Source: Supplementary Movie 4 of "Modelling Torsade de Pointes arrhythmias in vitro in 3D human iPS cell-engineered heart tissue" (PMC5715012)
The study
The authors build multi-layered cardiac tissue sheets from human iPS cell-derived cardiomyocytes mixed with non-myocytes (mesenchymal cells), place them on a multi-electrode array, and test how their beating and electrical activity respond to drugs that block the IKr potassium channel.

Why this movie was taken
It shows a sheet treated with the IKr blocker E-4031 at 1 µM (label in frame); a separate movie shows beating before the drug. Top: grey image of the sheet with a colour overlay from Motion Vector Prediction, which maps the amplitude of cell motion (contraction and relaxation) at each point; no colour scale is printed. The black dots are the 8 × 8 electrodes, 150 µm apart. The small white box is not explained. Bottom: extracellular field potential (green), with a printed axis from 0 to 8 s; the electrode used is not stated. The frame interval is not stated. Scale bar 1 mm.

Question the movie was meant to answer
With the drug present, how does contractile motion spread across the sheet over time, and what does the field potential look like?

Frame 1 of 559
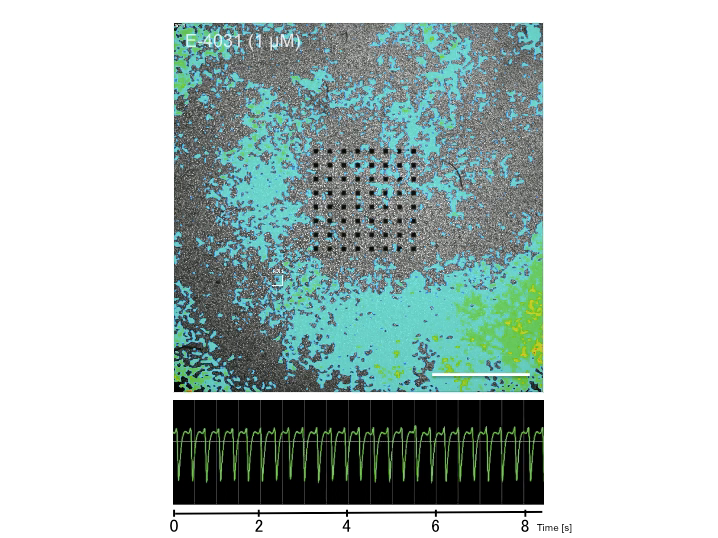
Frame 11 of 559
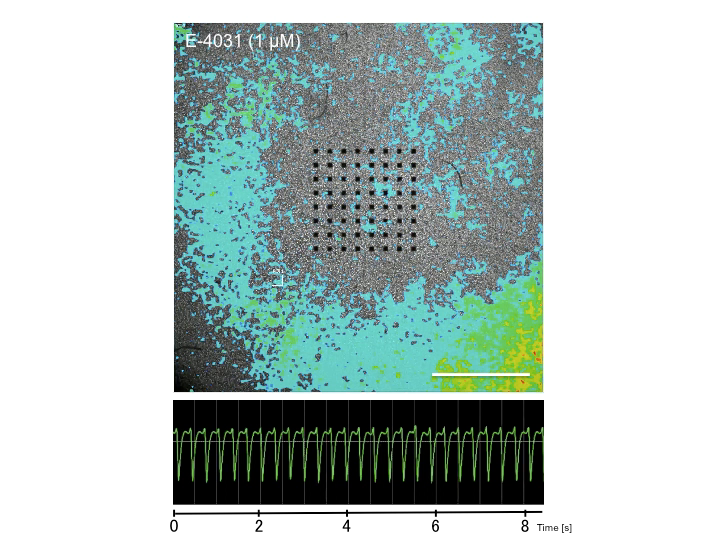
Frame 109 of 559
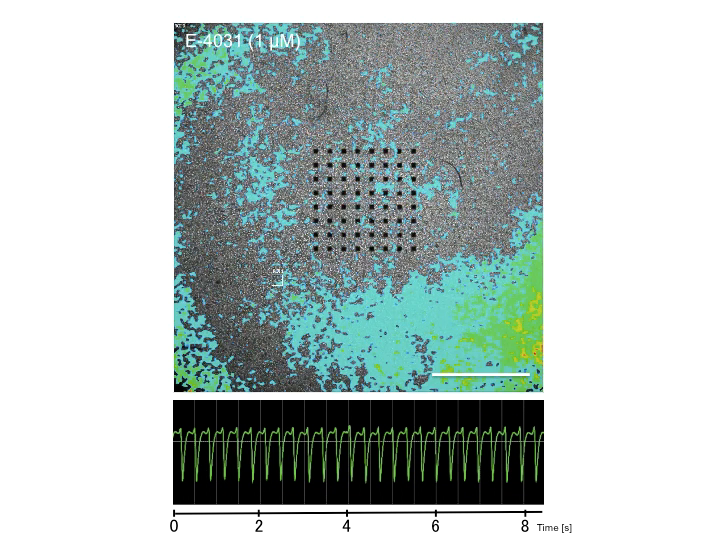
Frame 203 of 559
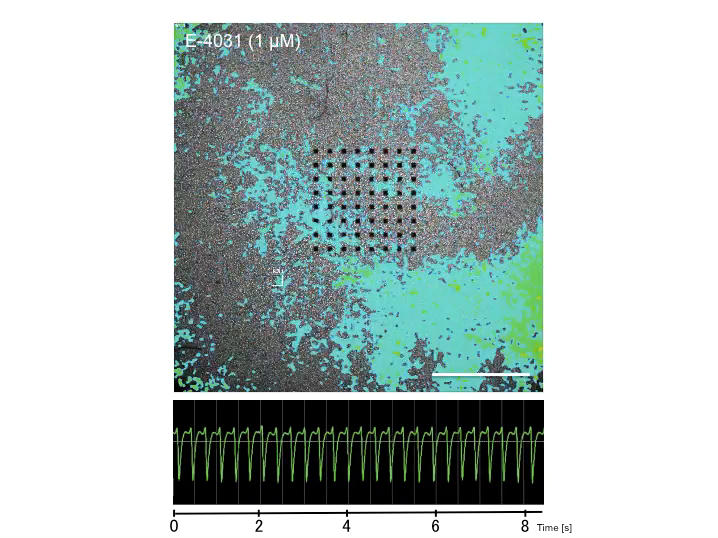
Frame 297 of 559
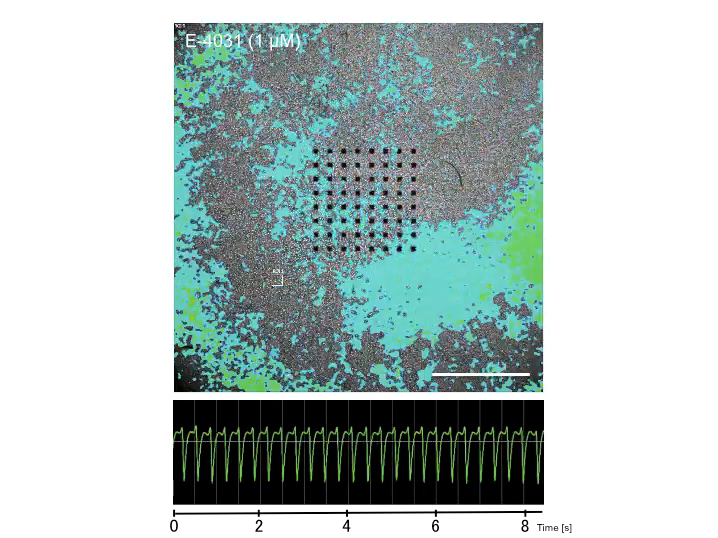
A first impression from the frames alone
The wave appears to travel very slowly, under about 1 cm/s, which would let a 0.32 s circuit fit inside a field less than 4 mm wide. Seen: in frames 297 and 483 an inner motion band beside the array and an older arc at the margin lie roughly 1 mm apart (array width 1.05 mm, scale bar 1 mm). The field potential repeats about every 0.32-0.34 s, and motion recurs about twice per cycle. Inference: if the two bands are contraction and relaxation of one wave, a full wavelength is about 2 mm and the apparent speed is only about 0.6 cm/s. A turn around a core a few tenths of a millimetre in radius gives a similar figure. Established: human iPS cell-derived cardiomyocyte sheets commonly conduct at several cm/s or more, and a wave at that speed and rate would be far longer than this field. Prolonged repolarization alone would lengthen the wave and make a small circuit harder, so conduction probably has to be strongly slowed. Possible causes are partial depolarization with sodium-channel inactivation and calcium-dependent upstrokes, electrotonic load from non-myocytes, weak gap-junction coupling, or activation during incomplete recovery. The notes discuss rate and repolarization but not this wavelength constraint. The main caveats are that the motion map and trace may not share one clock, few distinct maps per beat leave room for aliasing, and mechanical bands may not track the electrical front.

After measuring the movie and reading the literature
Rotating heart-sheet wave is slow, not extremely slow
In one drug-treated human heart-cell sheet, the rotating contraction wave moves at about 1.5 cm per second, more than twice the first reader's estimate and somewhat slower than beats before the drug in what looks like the same sheet.

No electrode or voltage map of this sheet during rotation can be made from the files, so electrical speed and mechanism are untested. What follows is the motion wave in one sheet.

A field under 4 mm wide can show a 0.32 s rotating wave if the wave is slow or the rest of the spiral lies outside it. The first reader judged the wave extremely slow, about 0.6 cm/s, from two bands about 1 mm apart.

The rotor is real. The field potential repeats every 0.32-0.33 s and motion recurs twice per turn. Phase mapping gives one spiral arm around a point about 0.4 mm above the electrode array, travelling outward. The map runs about 9% slow against the trace, but wavelength needs no clock.

The number was wrong. Two harmonics give a median wavelength of 4.5 mm, and 12 of 12 sector fits lie at 3.7-6.2 mm, or 11.5-19.1 mm/s. Synthetic spirals put the true pitch near 5 mm and exclude both 2 and 13.8 mm. The 1 mm is the dark gap between bands. Speeds below 1 cm/s occur only locally, in about the slowest tenth of points.

Is that abnormal? Movie 3, apparently the same field before the drug, gives contraction fronts at 18.6-23.2 mm/s in 4 of 4 beats by frame count, perhaps 26-31 after clock correction (inference). The rotor is about 1.7-2 times slower, though uncorrected ranges touch and the estimators differ. In another sheet the voltage-dye rotor is also slow, about 9 mm/s, so slowness need not be mechanical. But it turns at only about 1.4 Hz, which counts against fast rate as the whole cause. Calcium-dependent upstrokes, non-myocyte loading and weak coupling remain open.

The paper tabulates 43 mm/s before and 42 ± 19 mm/s at 1 µM, calls it unaffected and does not state the rhythm. Keyword searches found no wavelength or re-entry speed. Fig. 3 and Supplementary Figs 8 and 9 were viewed. The pre-drug motion wave also reads below the tabulated value, so part of the gap may be readout or sheet-to-sheet spread. The nearest outside paper opened, PMC7070090, reports circulating waves in human iPS rings whose speed depends on ring size. Left as new: one wavelength and one motion-front speed.

Verdict: bands, rate and slow travel confirmed; under 1 cm/s and drug-caused strong slowing not supported. Low interest.

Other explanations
1. Extreme slowing, under 1 cm/s with a 2 mm wavelength (first reader). For: two bands in one field; the slowest 10% of points are 8-10 mm/s. Against: 0 of 12 plane fits, and 2 mm synthetics read 2.0 mm. About 3% as stated for the sheet.

2. Electrical conduction is near 4 cm/s and the motion map understates it, through passive stretch or quantised amplitude. For: Table 1; pre-drug motion also reads below Table 1, and relaxation faster than contraction. Against: the voltage-dye rotor in another sheet is slow too. About 22%.

3. A specific extra mechanism: calcium-dependent upstrokes, non-myocyte loading or uncoupling. For: about 40% mesenchymal cells, immature tissue; simple rate dependence does not explain the slow voltage-dye rotor. Against: Table 1 shows no drug effect on conduction or first-peak amplitude. Untested. About 20%.

4. Display artefact: mismatch only about 9%, no repeated maps after the frozen opening. Under 3%.

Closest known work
- Nearest: PMC5715012 (source; opened). Same sheet, rotor and rate, with electrode conduction velocity. Left as new: the wavelength (about 5 mm) and motion-front speed during rotation, in 1 sheet.
- PMC7070090 (opened in part): re-entrant waves in human iPS heart-cell rings at about 2-4 Hz, wave speed rising with ring diameter; after re-entry stopped, spontaneous beats in one group exceeded 10 cm/s. Same: speed depends on the circuit in immature human tissue. Differs: fixed ring, no IKr block.
- PMC10373292 (opened in part): rotors in iPS atrial monolayers; cites earlier 3.5-18 cm/s (ventricular) and 2.5-5.6 cm/s (atrial).
- PMC6004038 (abstract only): microscopic re-entry in HL1-6 cells attributed to slow conduction.
- PMC5644204 (abstract only): rat co-cultures with arrhythmia on an 8 × 8 array.

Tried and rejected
- Looped map footage: none repeated except the frozen first nine frames.
- Slowed playback as the cause: mismatch only about 9%.
- First phase-gradient pass on Movies 9 and 11 returned missing values; redone. The Movie 11 speed printed in a check used an arbitrary 0.4 s period and is discarded.
- First Movie 3 trace crop was misplaced; redone in a check.
- Core size: not measurable from the noisy second-harmonic map.
- Simple rate dependence as a full cause: weakened by the slower-turning, slower-moving voltage-dye rotor.

